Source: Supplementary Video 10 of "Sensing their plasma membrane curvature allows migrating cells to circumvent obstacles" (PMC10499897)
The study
The authors use HL-60 cells, a human leukaemia line differentiated with DMSO into motile neutrophil-like cells, and compare wild-type cells with cells lacking Snx33, a membrane-binding BAR domain protein, testing leading-edge behaviour, actin regulation and migration.

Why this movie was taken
It belongs to a cell-cell collision assay in which cells are plated densely enough to meet while crawling on flat glass (fibronectin-coated and stimulated with the chemoattractant fMLP, per the general methods). The video's caption says wild-type cells; the main text cites the video when discussing Snx33 knockout cells, so genotype is slightly uncertain. Left: TIRF image, showing signal near the glass, of eGFP-Hem1, a component of the WAVE2 complex, which promotes actin nucleation; contrast appears inverted (darker means more signal). Right: bright field of the same area. An arrow marks the first moment of contact. The printed clock runs from 0 to 160 s over 17 frames, about 10 s apart. Scale bar 10 µm.

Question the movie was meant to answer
Where is the WAVE2 complex before and after two cells touch, and what do the cells' shape and direction of movement do?

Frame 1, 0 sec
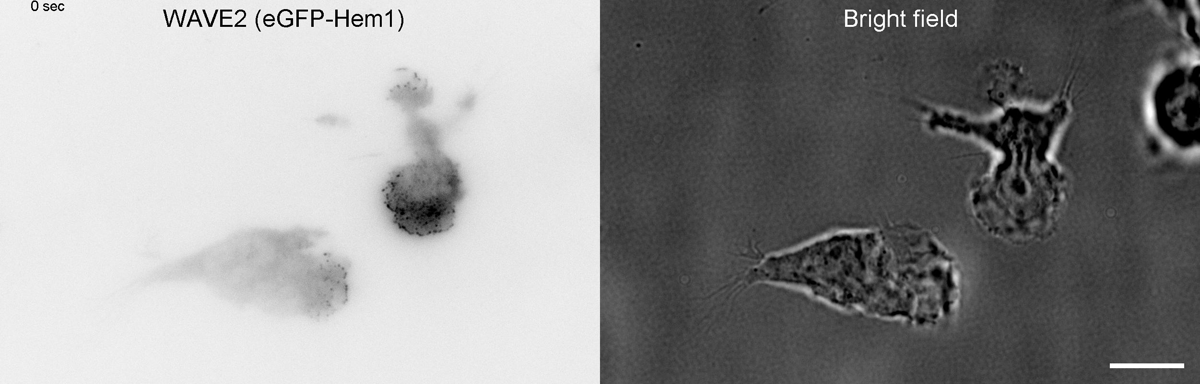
These are neutrophil-like HL-60 cells, which crawl by pushing out a thin, actin-filled lamellipodium in front while myosin contraction pulls in the rear. In such cells, active Rac recruits the WAVE2 complex to the front membrane, where it switches on Arp2/3 to nucleate branched actin. Hem1 is a subunit of that complex, so eGFP-Hem1 marks where the cell is probably driving protrusion. The collision tests whether a cell that meets another can take WAVE2 away from the blocked membrane and build a front elsewhere.

The cells have not yet touched, and both are polarized. The larger, wedge-shaped cell trails retraction fibres from a narrow tail and carries sparse Hem1 puncta along its broad opposite edge, its front. The other cell extends a rounded lamella toward that cell's path, with dense Hem1 puncta along the rim and in a band just behind it. A narrow neck joins this lamella to a body with drawn-out side processes, and a small second protrusion at the far end also bears Hem1 puncta. This cell therefore has one dominant front and a minor, possibly competing one. The diffuse signal partly reflects closeness to the glass, so the puncta are better evidence of WAVE2 recruitment. The cells' difference in brightness may simply reflect expression level.

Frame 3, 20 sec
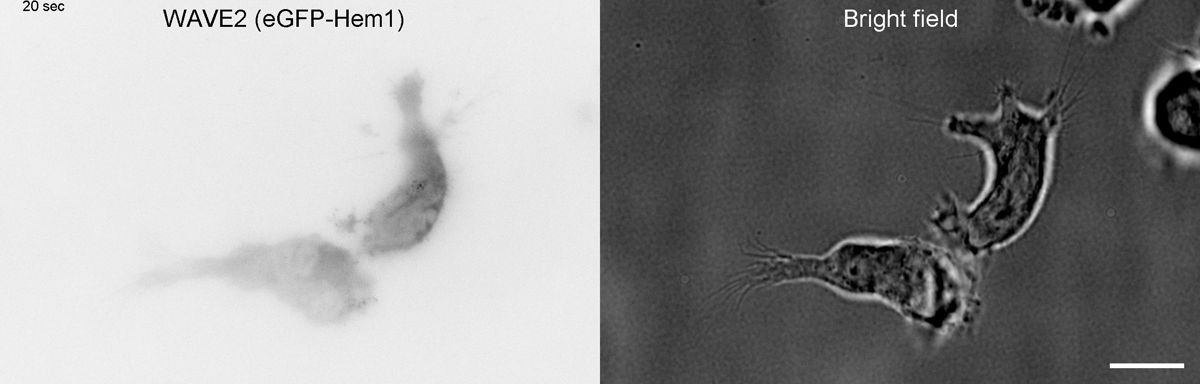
Contact is followed within about 10 s by both cells losing most of their WAVE2 from the touching membrane. At 10 s, when the arrow marks first touch, the upper cell still carries dense Hem1 puncta on the edge facing its neighbour. By 20 s that edge is nearly bare, leaving a faintly speckled small protrusion beside the contact and a little cluster of puncta farther back. The larger cell keeps only a few puncta at the corner of its front away from the contact. The diffuse signal persists behind the contact, so lift-off from the glass is unlikely to explain all of the loss. Puncta had already thinned somewhat by 10 s, so normal turnover or bleaching may contribute.

Blocked membrane probably stops supporting WAVE2 recruitment, perhaps through altered tension or curvature. Meanwhile the upper cell's minor far-end protrusion loses its puncta and shrinks, and the body thickens the neck into a curved band. No new dominant front has formed yet.

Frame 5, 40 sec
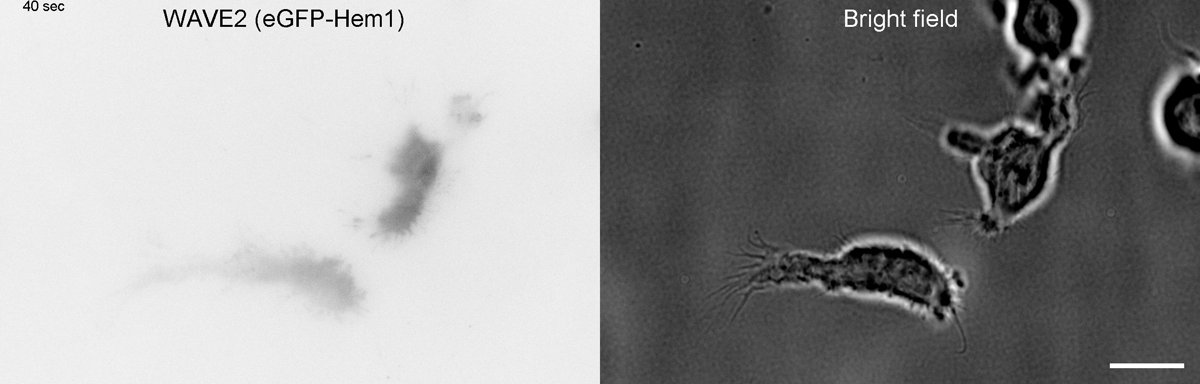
Both cells are now dismantling their old fronts and separating, and the upper cell has a small candidate front away from the collision. By 40 s a clear gap divides them, and fine fringes around their shrinking footprints look like retraction fibres left as membrane pulls back. Loss of WAVE2-driven actin assembly would probably let contractility and membrane tension draw the old lamellae in.

In the upper cell, the speckled protrusion beside the contact holds Hem1 until 30 s, then nearly vanishes. Meanwhile a side process at the opposite end gains Hem1 puncta by 30 s and becomes a small, punctate patch by 40 s, with a thickened process there in bright field. These puncta are much dimmer than those of the lost front, and the patch gains only about a twentieth of the Hem1 signal the cell has lost at the glass, so it is weak evidence for WAVE2 redistribution. A rounded third cell without a clear Hem1 footprint has moved in over the tip of that process and may be touching it.

The larger cell has lost its last corner puncta and narrowed, without a visible new front; its tail remains anchored.

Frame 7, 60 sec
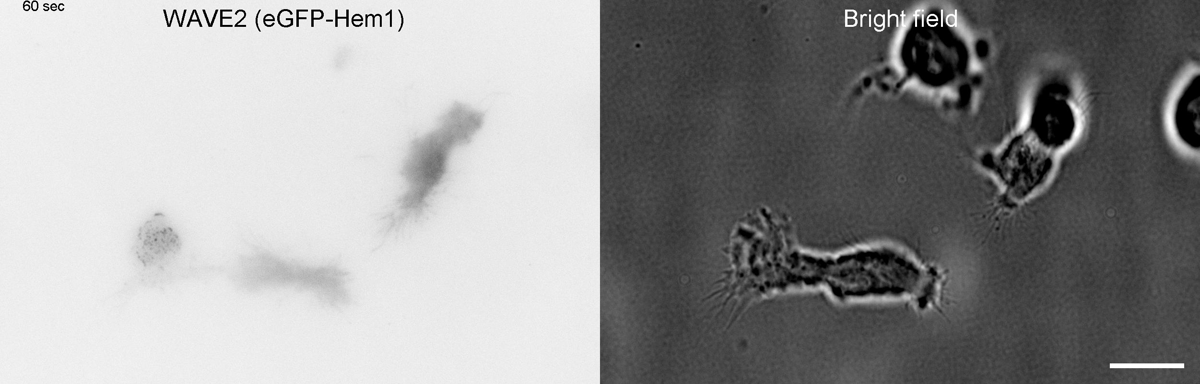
The larger cell has reversed polarity, building a WAVE2-rich front at what had been its tail. A few Hem1 puncta appear there by 50 s, and by 60 s they fill a rounded patch and line part of its outer rim, while bright field shows the narrow tail spreading into a ruffled, spiky lamella. The puncta and the spreading together argue for new WAVE2-driven protrusion rather than closer adhesion alone. Losing the old front probably lifted its long-range inhibition, through membrane tension, which limits secondary fronts in neutrophils (PMC4900667), or through competition for WAVE2 and Rac activators, letting Rac overcome the contractile rear. The old front bears small, bleb-like bulges at 50 s and then narrows further, consistent with contraction there.

The upper cell keeps retracting from the collision, leaving fibres behind. Its far process becomes a thick, rounded bulge, and the Hem1 patch there turns diffuse, so it has not become a front. The third cell has left this bulge, travelling about 15 µm in 20 s while rounded, so it is probably drifting loosely attached rather than crawling.

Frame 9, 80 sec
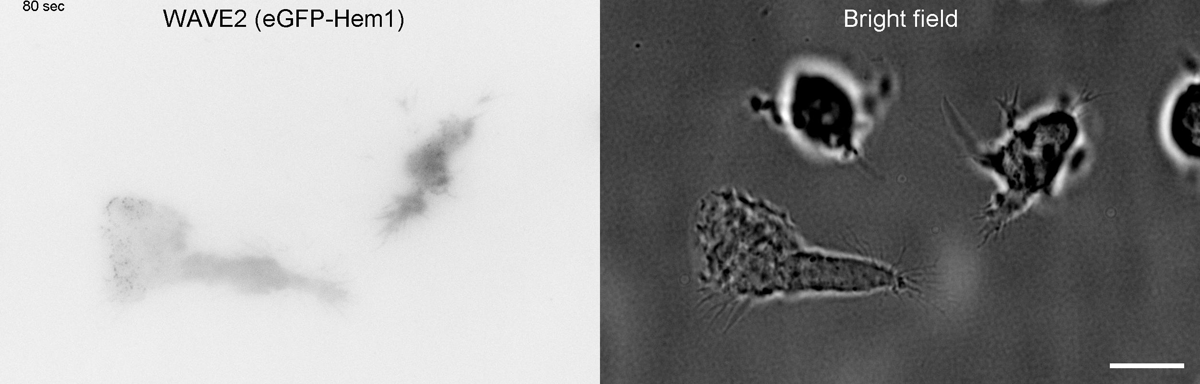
The larger cell has turned its reversal into a clear front-rear axis, with WAVE2 now confined to the leading part of its new front. Hem1 puncta that filled the young patch give way to short arcs on the outer rim by 70 s. By 80 s the arcs have broken up and most puncta lie in a band within about 3 µm of the margin, gathered toward the two corners of a broad, flat fan, leaving the lamella behind mainly diffuse. This fits outward-moving WAVE2 recruitment, since in other work on HL-60 cells the actin that WAVE2 nucleates strips the complex from the membrane (PMC8185649). The body narrows and feeds toward the fan, and the old front tapers to a point holding retraction fibres, so it now acts as the contractile rear.

The upper cell remains unpolarized: its rounded bulge settles and flattens into a spiky outline, with mottled Hem1 but no punctate rim. Thin strands from its side process reach toward the drifting third cell at 70 s, and by 80 s the process ends freely. A fibre was already present there at 40 to 50 s, so the third cell may only have brushed it.

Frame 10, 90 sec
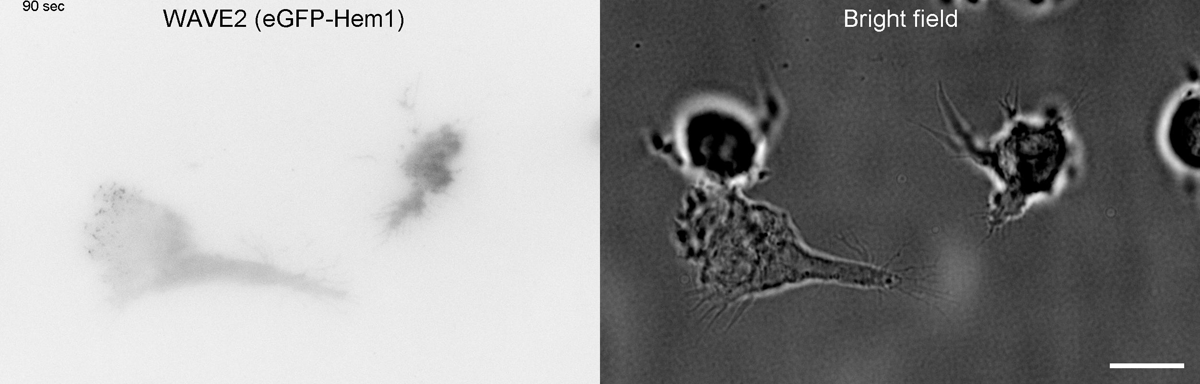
The larger cell meets a second obstacle as it steers its new front: the rounded third cell, which has drifted at about 1 µm/s since leaving the upper cell, has reached a corner of the fan, and their outlines now meet. WAVE2 has not visibly left this contact. Hem1 puncta instead cluster at the adjoining corner of the fan and along the outer edge beside it, where bright field shows coarser ruffles. The opposite corner has lost most of its puncta and bears fine, fibre-like strands, so protrusion is probably being biased toward one side of the front. Contact may be too recent for a response, or the third cell, with no clear Hem1 footprint, may overlie the lamella rather than block it; detached HL-60 cells drift at tens of micrometres per minute in gentle flow (PMC9054779). Meanwhile the larger cell's rear narrows as its body is drawn into the fan, consistent with rear contraction.

The upper cell rounds up while its Hem1 footprint stays about the same size, still without a punctate rim, so its bare processes look more like retraction than a new front.

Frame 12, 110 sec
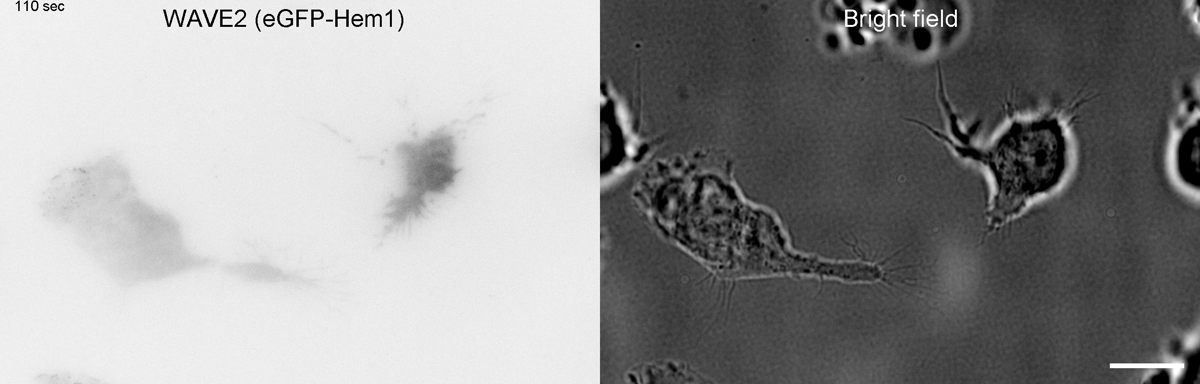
The larger cell keeps its new front going through the second encounter and turns toward the corner where WAVE2 had gathered. At 100 s Hem1 puncta crowd that corner, including the margin beside the drifting third cell, even though that cell now sits across the leading edge. By 110 s the third cell has largely cleared it and the front has advanced roughly 5 µm, so this contact causes no prompt loss of WAVE2 or retraction, unlike the first. The third cell drifts on without an adherent Hem1 footprint, so it probably overlies or brushes the lamella instead of blocking its basal edge. Bright puncta are about half as many by 110 s, which could be a delayed contact response or normal turnover.

The opposite corner stays pinned by fibres and becomes a smooth flank, so protrusion has become confined to a narrower front. Behind it the neck's footprint thins while the fibre-anchored tail barely shortens, suggesting slow release of rear adhesion.

The upper cell stays rounded and still lacks a punctate rim. A speckled lamella, probably from another Hem1-expressing cell, enters the field on the side of the larger cell's fibre-pinned flank.

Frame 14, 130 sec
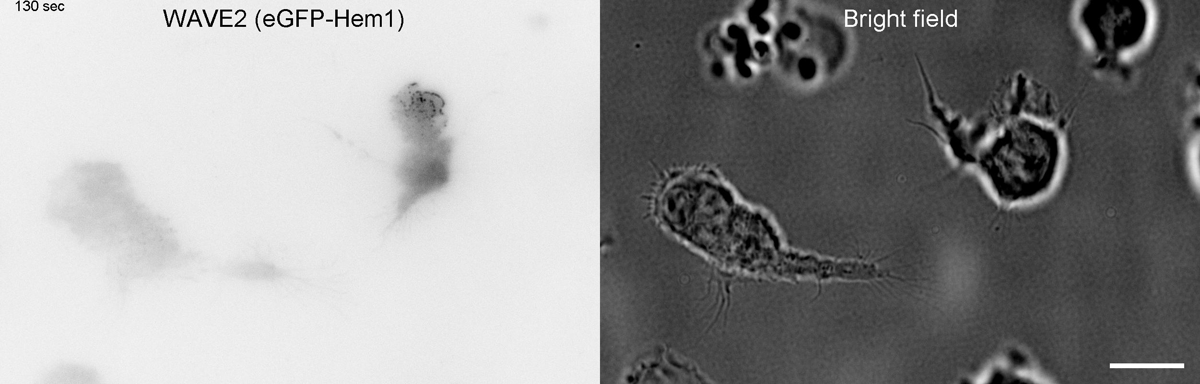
The upper cell finally repolarizes, about a minute after the larger cell did, building a WAVE2-rich front on the side away from the larger cell. Hem1 puncta appear in a small patch there at 120 s, before bright field clearly shows a sheet. By 130 s they speckle a rounded lamella and form short arcs near its rim, while bright field shows a ruffled sheet. This order fits WAVE2 recruitment driving Arp2/3-based protrusion. The opposite process tapers into a smooth tail, and the side processes stay without puncta, so one front now appears to dominate.

The larger cell meanwhile loses its front, WAVE2 first. Its rim puncta are nearly gone by 120 s while the sheet is still extended, and by 130 s the edge has drawn back about 3 µm, leaving short fibres. Faint puncta now speckle the body's flank nearer the tail. The upper cell's sharp puncta argue against simple defocus. This may be a delayed response to the drifting third cell, or spontaneous front instability with the tail still anchored; HL-60 fronts carry a local Rac inhibition that destabilizes them (PMC10553818).

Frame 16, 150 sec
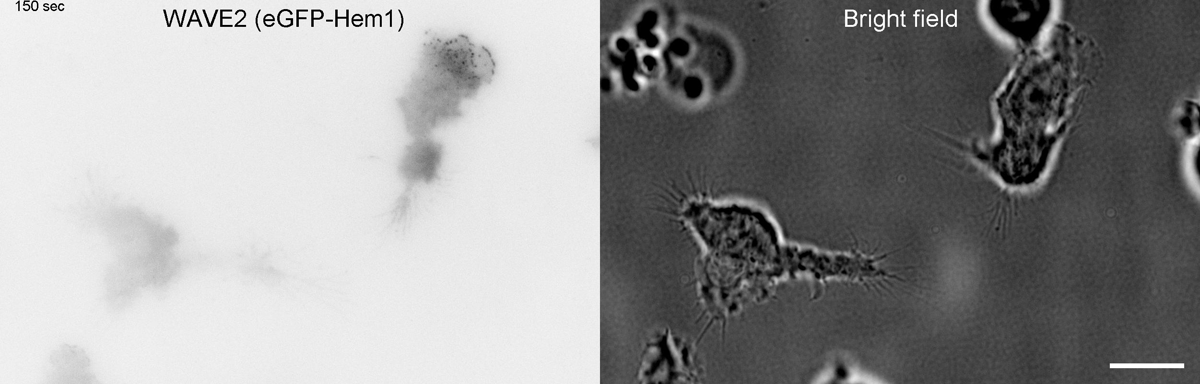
The upper cell now migrates with a single sustained front away from the first collision. Its Hem1-lined margin advances about 7 to 8 µm in 20 s, its body flows into the lamella, and its side processes shorten into fine spikes, all consistent with one WAVE2 front driving protrusion while contraction clears the rest. A waist separates the new footprint from the old rear, which still trails fibres. A rounded cell meets this front at 140 s, right beside its brightest rim arc, and overlaps the other side by 150 s. Puncta persist throughout. That cell travels in parallel with the unattached-looking clump, so it is probably drifting over the front without blocking its basal edge.

The larger cell starts a third front from its fibre-bearing flank. Puncta about half as bright as those of its second front speckle a small sheet and the adjoining body at 140 s, and the sheet broadens into a ruffled fan by 150 s as the previous front tapers, leaving retraction fibres. Puncta have faded to diffuse signal by then. The Hem1-expressing cell that entered earlier has come within about 6 µm, and a fibre from the fan seems to reach it, so the fading may reflect weak recruitment or another encounter.

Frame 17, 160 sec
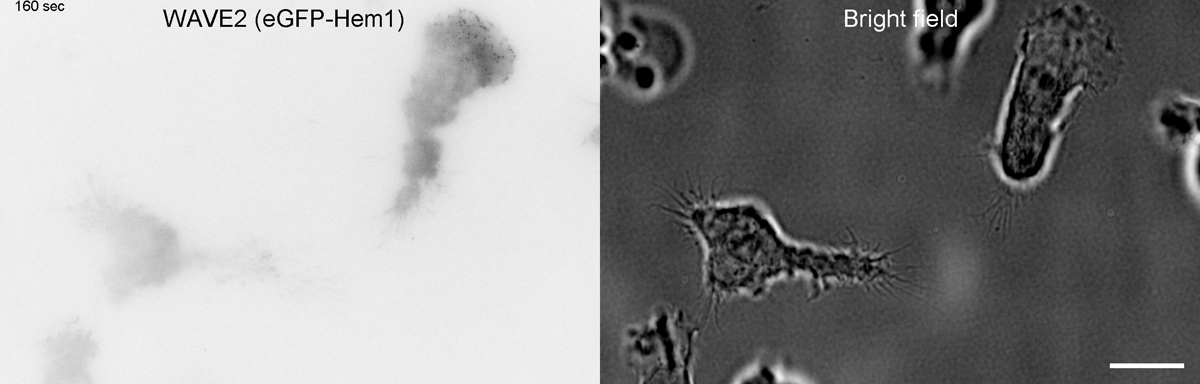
The upper cell ends the movie as a single-fronted migrating cell, moving away from the first collision. Its lamella advances about 3 µm and broadens while its body becomes a smooth column with a rounded, fibre-trailing rear, and the side spikes are nearly gone. Hem1 puncta are finer and the rim arc is broken into short pieces, yet the front keeps spreading, which fits rapid turnover of WAVE2 patches rather than front collapse. The rounded neighbour has drifted clear along with the clump, leaving the front intact. This supports the idea that it overlay the cell without blocking its basal edge.

The larger cell's third front fails. Its ruffled sheet draws in, and the footprint beneath is diffuse and without puncta. The approaching Hem1-expressing cell is now about 4 µm away with fibres between them, so contact through fibres could contribute, although the two footprints do not touch. A few faint puncta dot the opposite process, which thickens, hinting at weak recruitment there too. Fibre-bearing processes still hold the cell at both ends, probably hindering net movement. Both cells rebuilt fronts after the collision, but only the upper one has a sustained front at the end.

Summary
HL-60 cells crawl when active Rac recruits WAVE2 to the front membrane, where it drives branched actin assembly, while contraction pulls in the rear. At 0 s both cells carry Hem1 puncta at their fronts, and the upper cell also has a minor protrusion. The cells touch at 10 s. By 20 s both have lost most puncta from the touching edges, and by 40 s they have retracted apart.

The larger cell reverses: puncta appear at its former tail from 50 s, and a fan with Hem1 puncta just behind its margin forms by 80 s. A drifting third cell crosses this front at 90–110 s while it keeps advancing. Its puncta are nearly gone by 120 s, and it retracts by 130 s. A third, weakly punctate front begins at 140 s and fails by 160 s as another Hem1-expressing cell nears it.

The upper cell's early patch, beneath the third cell, does not last, and the cell rounds up. A new WAVE2-rich front appears at 120 s and carries it away from the collision through 160 s. Loss of a blocked front probably frees WAVE2 or Rac activity for use elsewhere.

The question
Partly answered. Before contact, WAVE2 puncta mark the leading edges (0–10 s). After contact they leave the touching membrane (20–40 s) and later mark new fronts away from it: the larger cell's old tail (50–110 s) and the upper cell's far side (120–160 s). Both cells narrow and retract, then extend new lamellae. Both also move away: the larger cell's outline shifts up to about 18 µm by 130 s, then slips back to end about 14 µm away, while the upper cell moves about 9 µm, nearly all after 120 s.

The sequence is clear, but causation is not. Puncta later return as bright as before in the upper cell, so bleaching does not explain their loss. However, this is one collision, puncta were already thinning at 10 s, and later encounters complicate the outcome. An uncollided wild-type cell in the paper's Supplementary Video 6 also loses many puncta within a minute, though it keeps its direction. The movie cannot show that the same molecules relocated, or test Snx33's role, especially with genotype uncertain.

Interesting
1. The cells repolarize about a minute apart, the larger one through its former tail. The tail may be primed for protrusion, or the upper cell's third-cell contact may have delayed it. The timing difference is clear, the cause uncertain. Imaging Rac and myosin activity across many isolated collisions would test this.

2. Rounded, drifting cells crossing a front do not promptly clear WAVE2 (90–110 s, 140–160 s). Eviction may require blocking the basal edge rather than touch alone. Confidence is low to moderate, because the larger cell loses its front by 130 s. Volumetric imaging, with beads placed above or against the edge, could separate these.

3. The larger cell's later fronts fail while fibre-bearing processes hold both ends, whereas the upper cell sustains its front as its side processes withdraw. Persistent adhesion may raise tension, which removes WAVE2 from the membrane in HL-60 cells within seconds of osmotic swelling (PMC4900667); weak recruitment may come first; or the adherent cell approaching the third front may matter. Confidence is low. Severing the fibres or lowering fibronectin, with a tension reporter and no neighbours nearby, would test the order.

